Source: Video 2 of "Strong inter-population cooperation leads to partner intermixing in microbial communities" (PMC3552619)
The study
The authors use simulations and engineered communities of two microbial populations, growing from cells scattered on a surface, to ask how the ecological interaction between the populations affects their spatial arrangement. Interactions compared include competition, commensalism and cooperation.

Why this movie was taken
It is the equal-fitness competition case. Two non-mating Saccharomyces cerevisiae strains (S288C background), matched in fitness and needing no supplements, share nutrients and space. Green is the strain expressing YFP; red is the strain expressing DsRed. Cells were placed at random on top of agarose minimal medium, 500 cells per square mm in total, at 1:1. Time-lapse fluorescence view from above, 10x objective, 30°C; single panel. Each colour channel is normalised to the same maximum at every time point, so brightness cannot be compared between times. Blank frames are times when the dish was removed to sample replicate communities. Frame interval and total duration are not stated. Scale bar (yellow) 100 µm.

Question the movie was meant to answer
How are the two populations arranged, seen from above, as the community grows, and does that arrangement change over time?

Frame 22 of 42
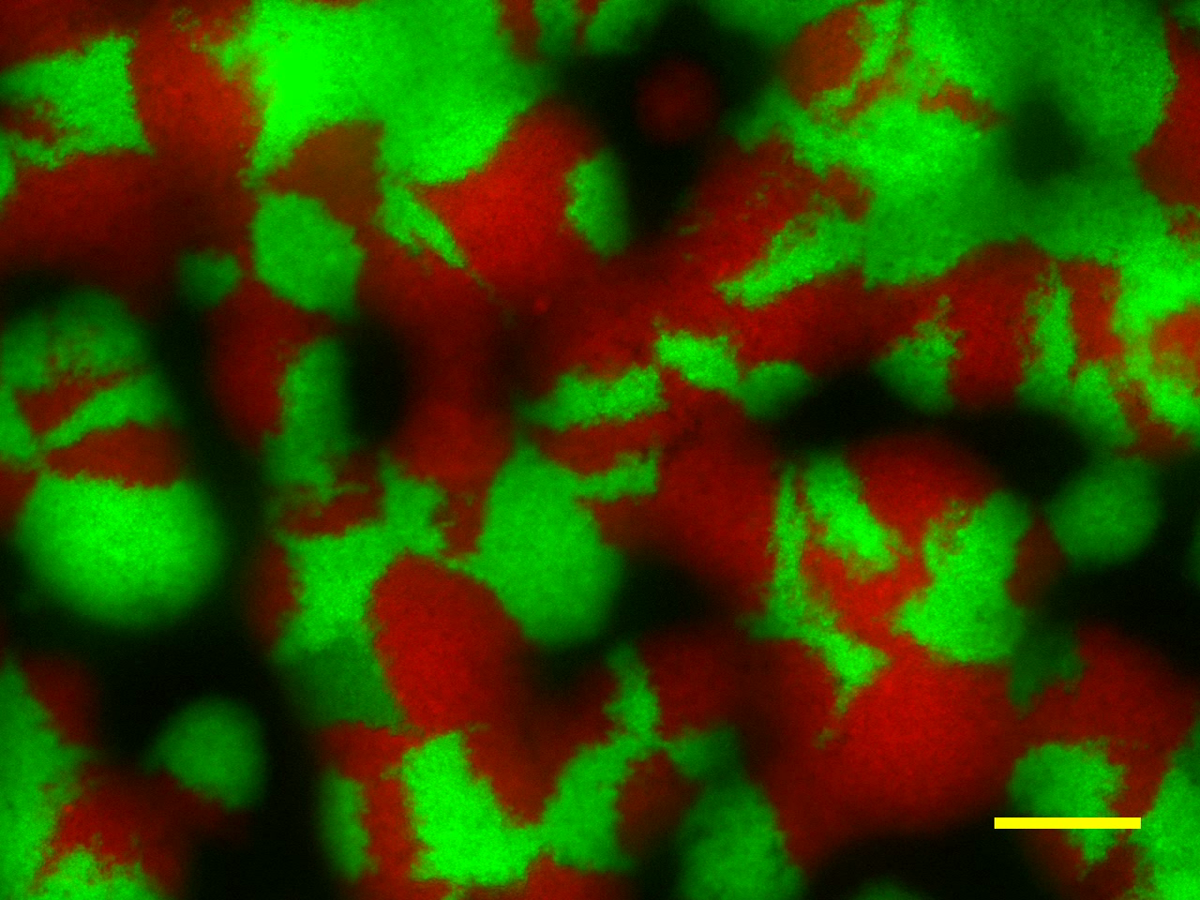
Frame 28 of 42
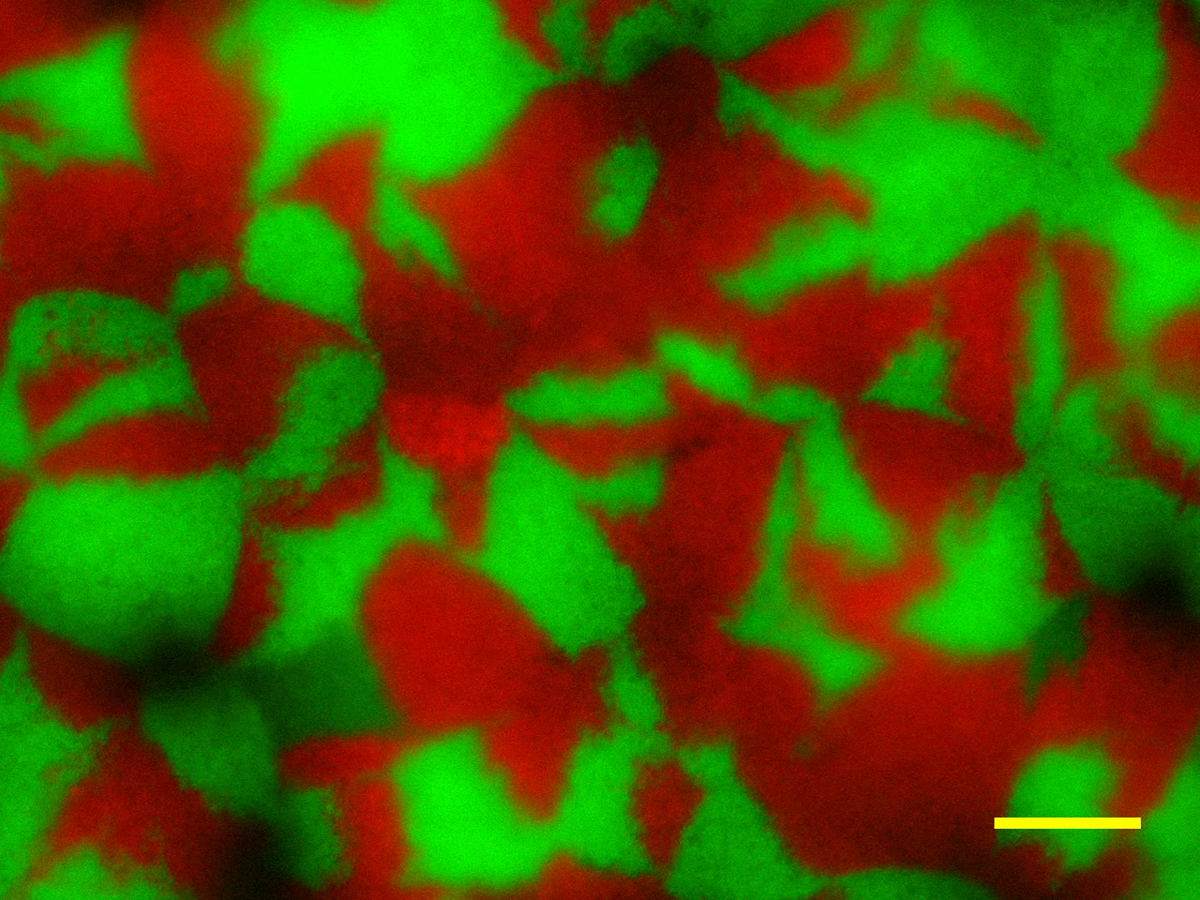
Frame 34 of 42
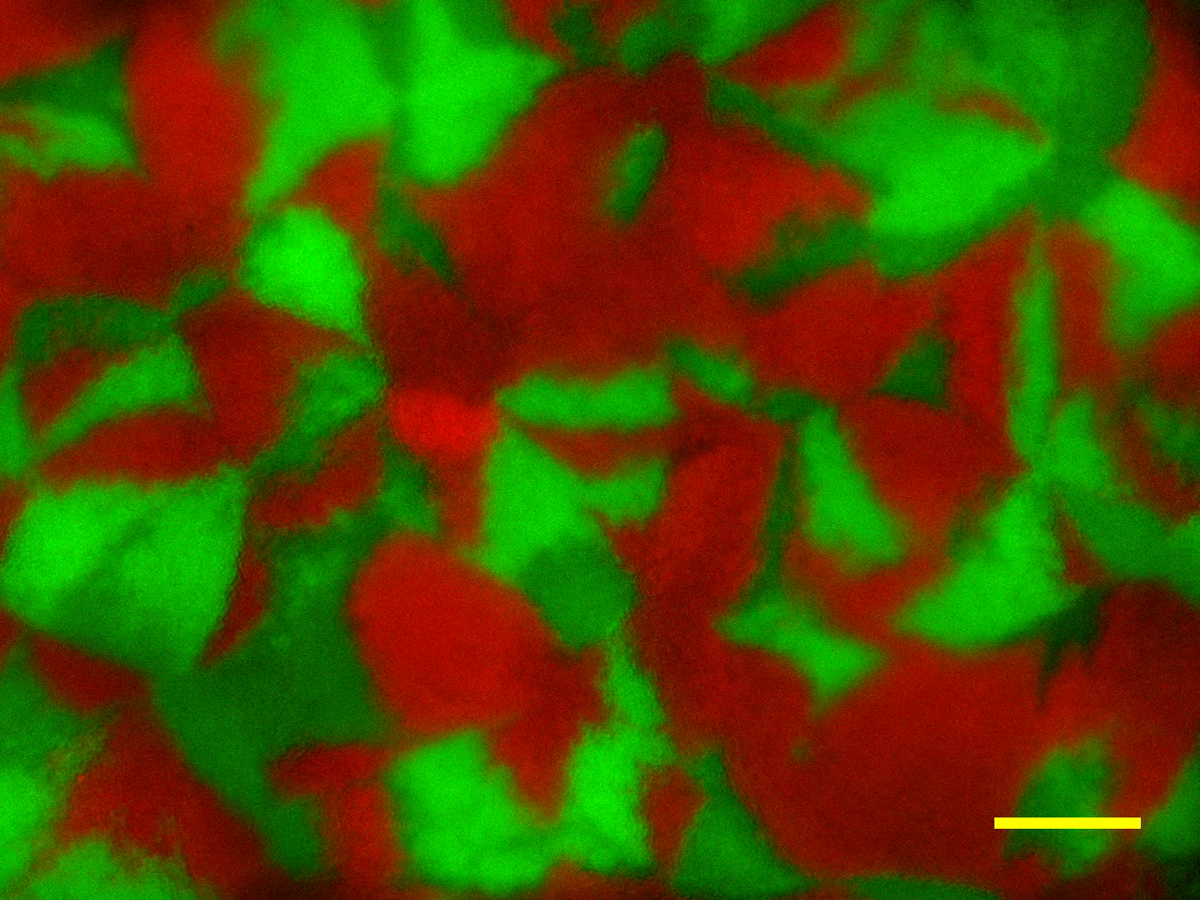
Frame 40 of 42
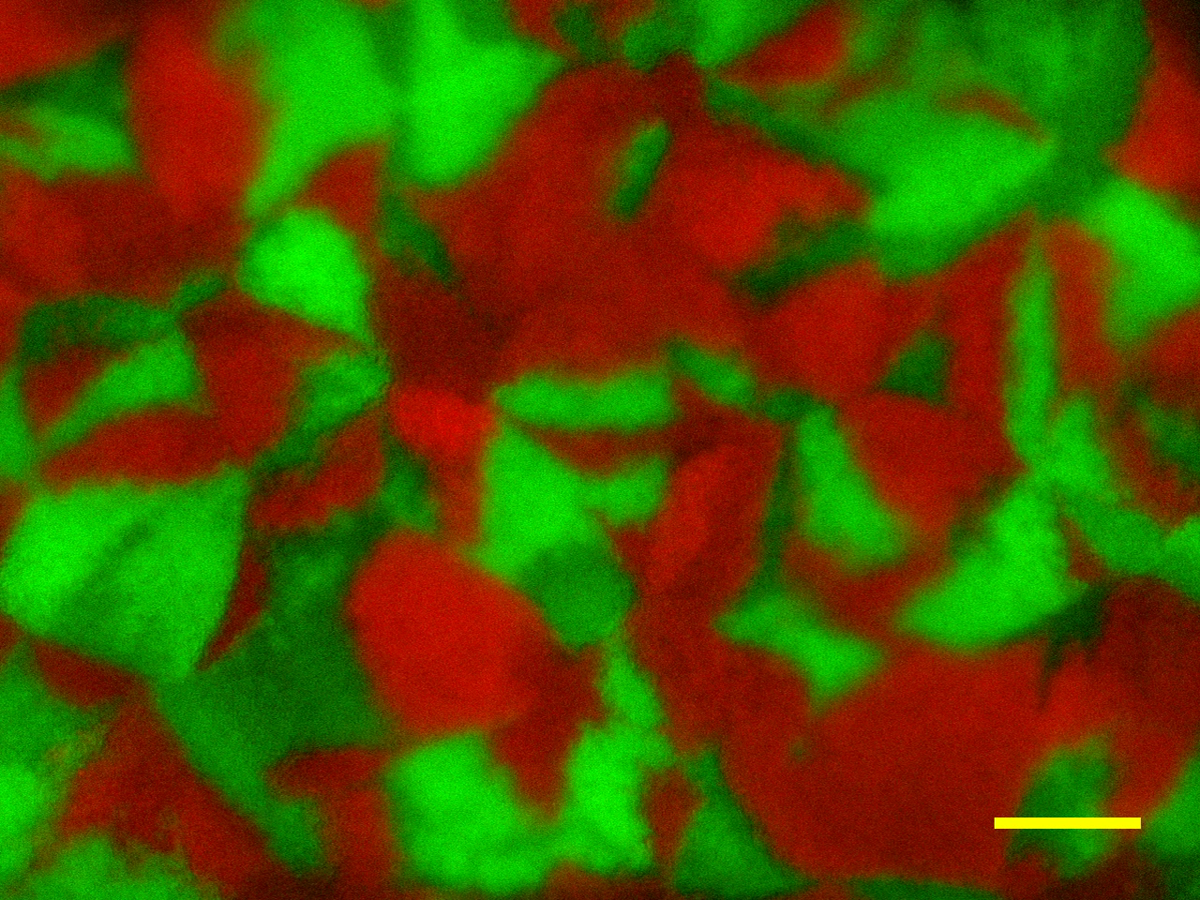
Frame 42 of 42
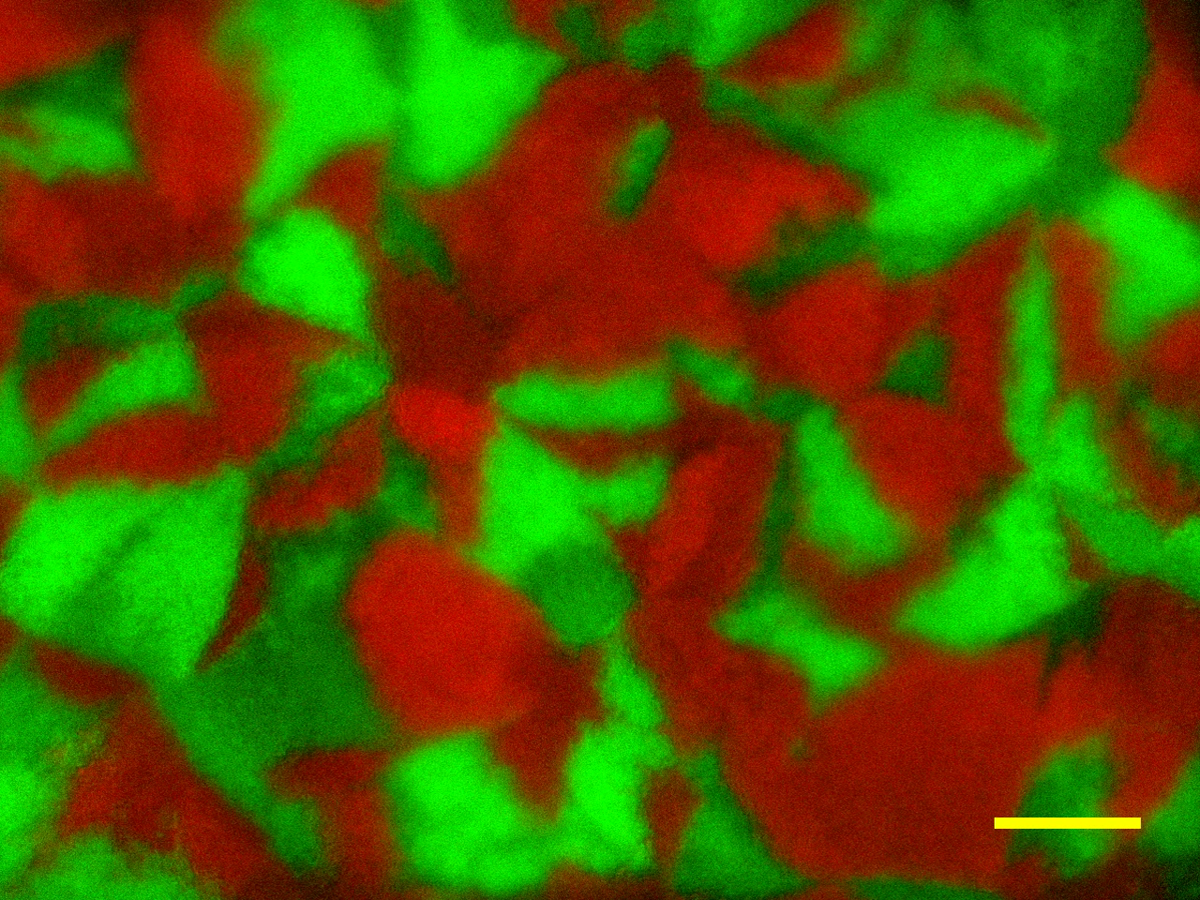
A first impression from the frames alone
A sharply bounded dim domain emerges inside a YFP patch that had looked uniform. Frames: this patch formed by fusion of several similarly bright YFP families (about frames 12-17). It looks nearly uniform at frames 22-28, hints at a dimmer end by 31-32, and from 33 shows a dark domain with an abrupt edge that keeps its place to 42. Established: yeast daughters stay near their mothers, so a sharp edge inside one strain can mark a lineage border. Inference: one fused family may have diverged late in YFP per cell, thickness or metabolic state. Unlike the two families dim from the start, this one was not obviously weak early. Refocusing around frames 32-33 could sharpen the edge but does not readily explain a difference between adjacent same-strain areas.

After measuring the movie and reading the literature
Late dim domain inside a fused yeast patch
In a crowded yeast lawn, one end of a same-strain fluorescent patch became about a third dimmer than the rest late in growth, with an abrupt edge that stayed put near a line where cell families had fused, but most such fusion lines show no new edge and the cause cannot be told from the movie.

What is missing comes first: the movie cannot measure YFP per cell, height or viability, no equal-fitness replicate is available, and a field-wide test did not show that late brightness edges follow family borders as a rule.

What is seen is one domain. Three YFP families with nearly equal brightness at frame 12 fuse by frame 15 and pile up. In frames 22-27 the lower end is a dim, sloping flank filling a gap; by 28-30 that has almost evened out. Then a different feature appears. Across one line the green ratio falls from 0.94 at frame 29 to 0.84 at 31, 0.79 at 32, 0.67 at 33, and remains 0.62-0.67. The edge holds its place in all 13 frames from 30 to 42. Frames do not shift, red does not rise there, and blurring a late frame does not remove the difference. The largest jump does coincide with refocusing, but the step began earlier.

Is the edge a family border? Labels carried forward from frame 12 put the top/middle fusion line about 9 um from it and the middle/bottom line about 28 um away. A second measurement agrees: the log2 step across the top/middle line rises from 0.03 to 0.41, while across the middle/bottom line it ends at 0.02. A DsRed family that was bright from the start kept a border that drifted about 18 um, so a 9 um miss is acceptable. The dim domain is then two families, not the single diverging family the first reader proposed.

Several results count against a lineage reading. Two families must dim together, on the low, last-filled side, where height or nutrition could act on both. New late steps appear at 8 of 64 green fusion lines but also at 24 of 347 random cuts inside single families; for DsRed 0 of 97 and 1 of 553. An earlier gradient test was also nearly flat, 46% against 41%. Late dimming is common: the median green family falls to 0.89. The bottom family grew slowly early (13th percentile), the middle one did not, giving little support to a mutant founder.

Videos 3 and 4 show no late-emerging block, though Video 4 has lasting differences between green families. The paper prints the block in Figure 2A at hour 45 and not at hour 29; passages read do not mention it, nor do the supplements opened. Constitutive promoters are known to fall as glucose runs out. I rate family difference and local environment about equally likely; a z-stack and single-cell YFP from both sides would decide.

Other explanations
(1) Height, surface relief or local nutrient environment, with no family difference, about 40%. For: the domain lies on the last-filled low flank; two families dim together; many green families dim late; 24 of 347 cuts within single families also gain a new step. Against: the relief gradient had almost gone by frames 28-30 and the later edge is sharper and about 40-50 px away; the edge lies near a fusion line. (2) A dim same-strain layer growing over, about 12%. For: a nearby green patch at (395,535) really was overrun by red (green 163 to 70, red 33 to 94, frames 28 to 42). Against: red does not rise in the domain and the edge does not advance. (3) Refocus, display scaling or other imaging artefact, about 8%. For: the biggest jump coincides with refocus and rescaling at 32-33. Against: step already 0.84 and 0.79 at 31-32; linear rescaling cannot change a local ratio; blurring does not remove it, though Gaussian blur only approximates a focus change. (4) Respiration-deficient or mutant founder, a sub-case of the best explanation, about 5%. For: the bottom family grew a little slowly (log growth 1.49, 13th percentile of 69). Against: the middle family, also dim late, was ordinary (35th percentile).

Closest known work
Nearest opened: PMC3552619, the source; same field, Figure 2A prints the dim block without comment. Left as new: only the timing, the sharp fixed edge and its nearness to one fusion line. PMC4480987 (opened, passages): constitutive promoters, a set that includes glycolytic ones such as ADH1, fall sharply as glucose is depleted; the detailed time course read names TEF1, TEF2, TDH3, PGK1 and RPL3, not ADH1; liquid batch culture, no families or borders. PMC9981460 (not opened, abstract): young isogenic yeast colonies contain metabolically different subpopulations; not traced to founders. PMC3736409 (not opened, abstract): yeast microcolonies differentiate into upper and lower layers; vertical, not side by side. PMC10793178 (not opened, abstract): method for single-cell fermentative versus respiratory state.

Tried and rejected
Whole-field gradient test: within 15 px of fusion lines 46% of strong late gradients vs 41% of eligible pixels (green), 49% vs 46% (red); its rolled-map p=0.000 rests on an unfair null and is not used. Fairer line-versus-random-cut test: 8/64 vs 24/347 green, 0/97 vs 1/553 red; no clear rule. Bottom family alone as the dim domain: rejected, no late step at the middle/bottom line (0.02). Threshold area of the domain merged with neighbours and was discarded. Defocus alone: not supported by blur test. DsRed overgrowth: not supported.

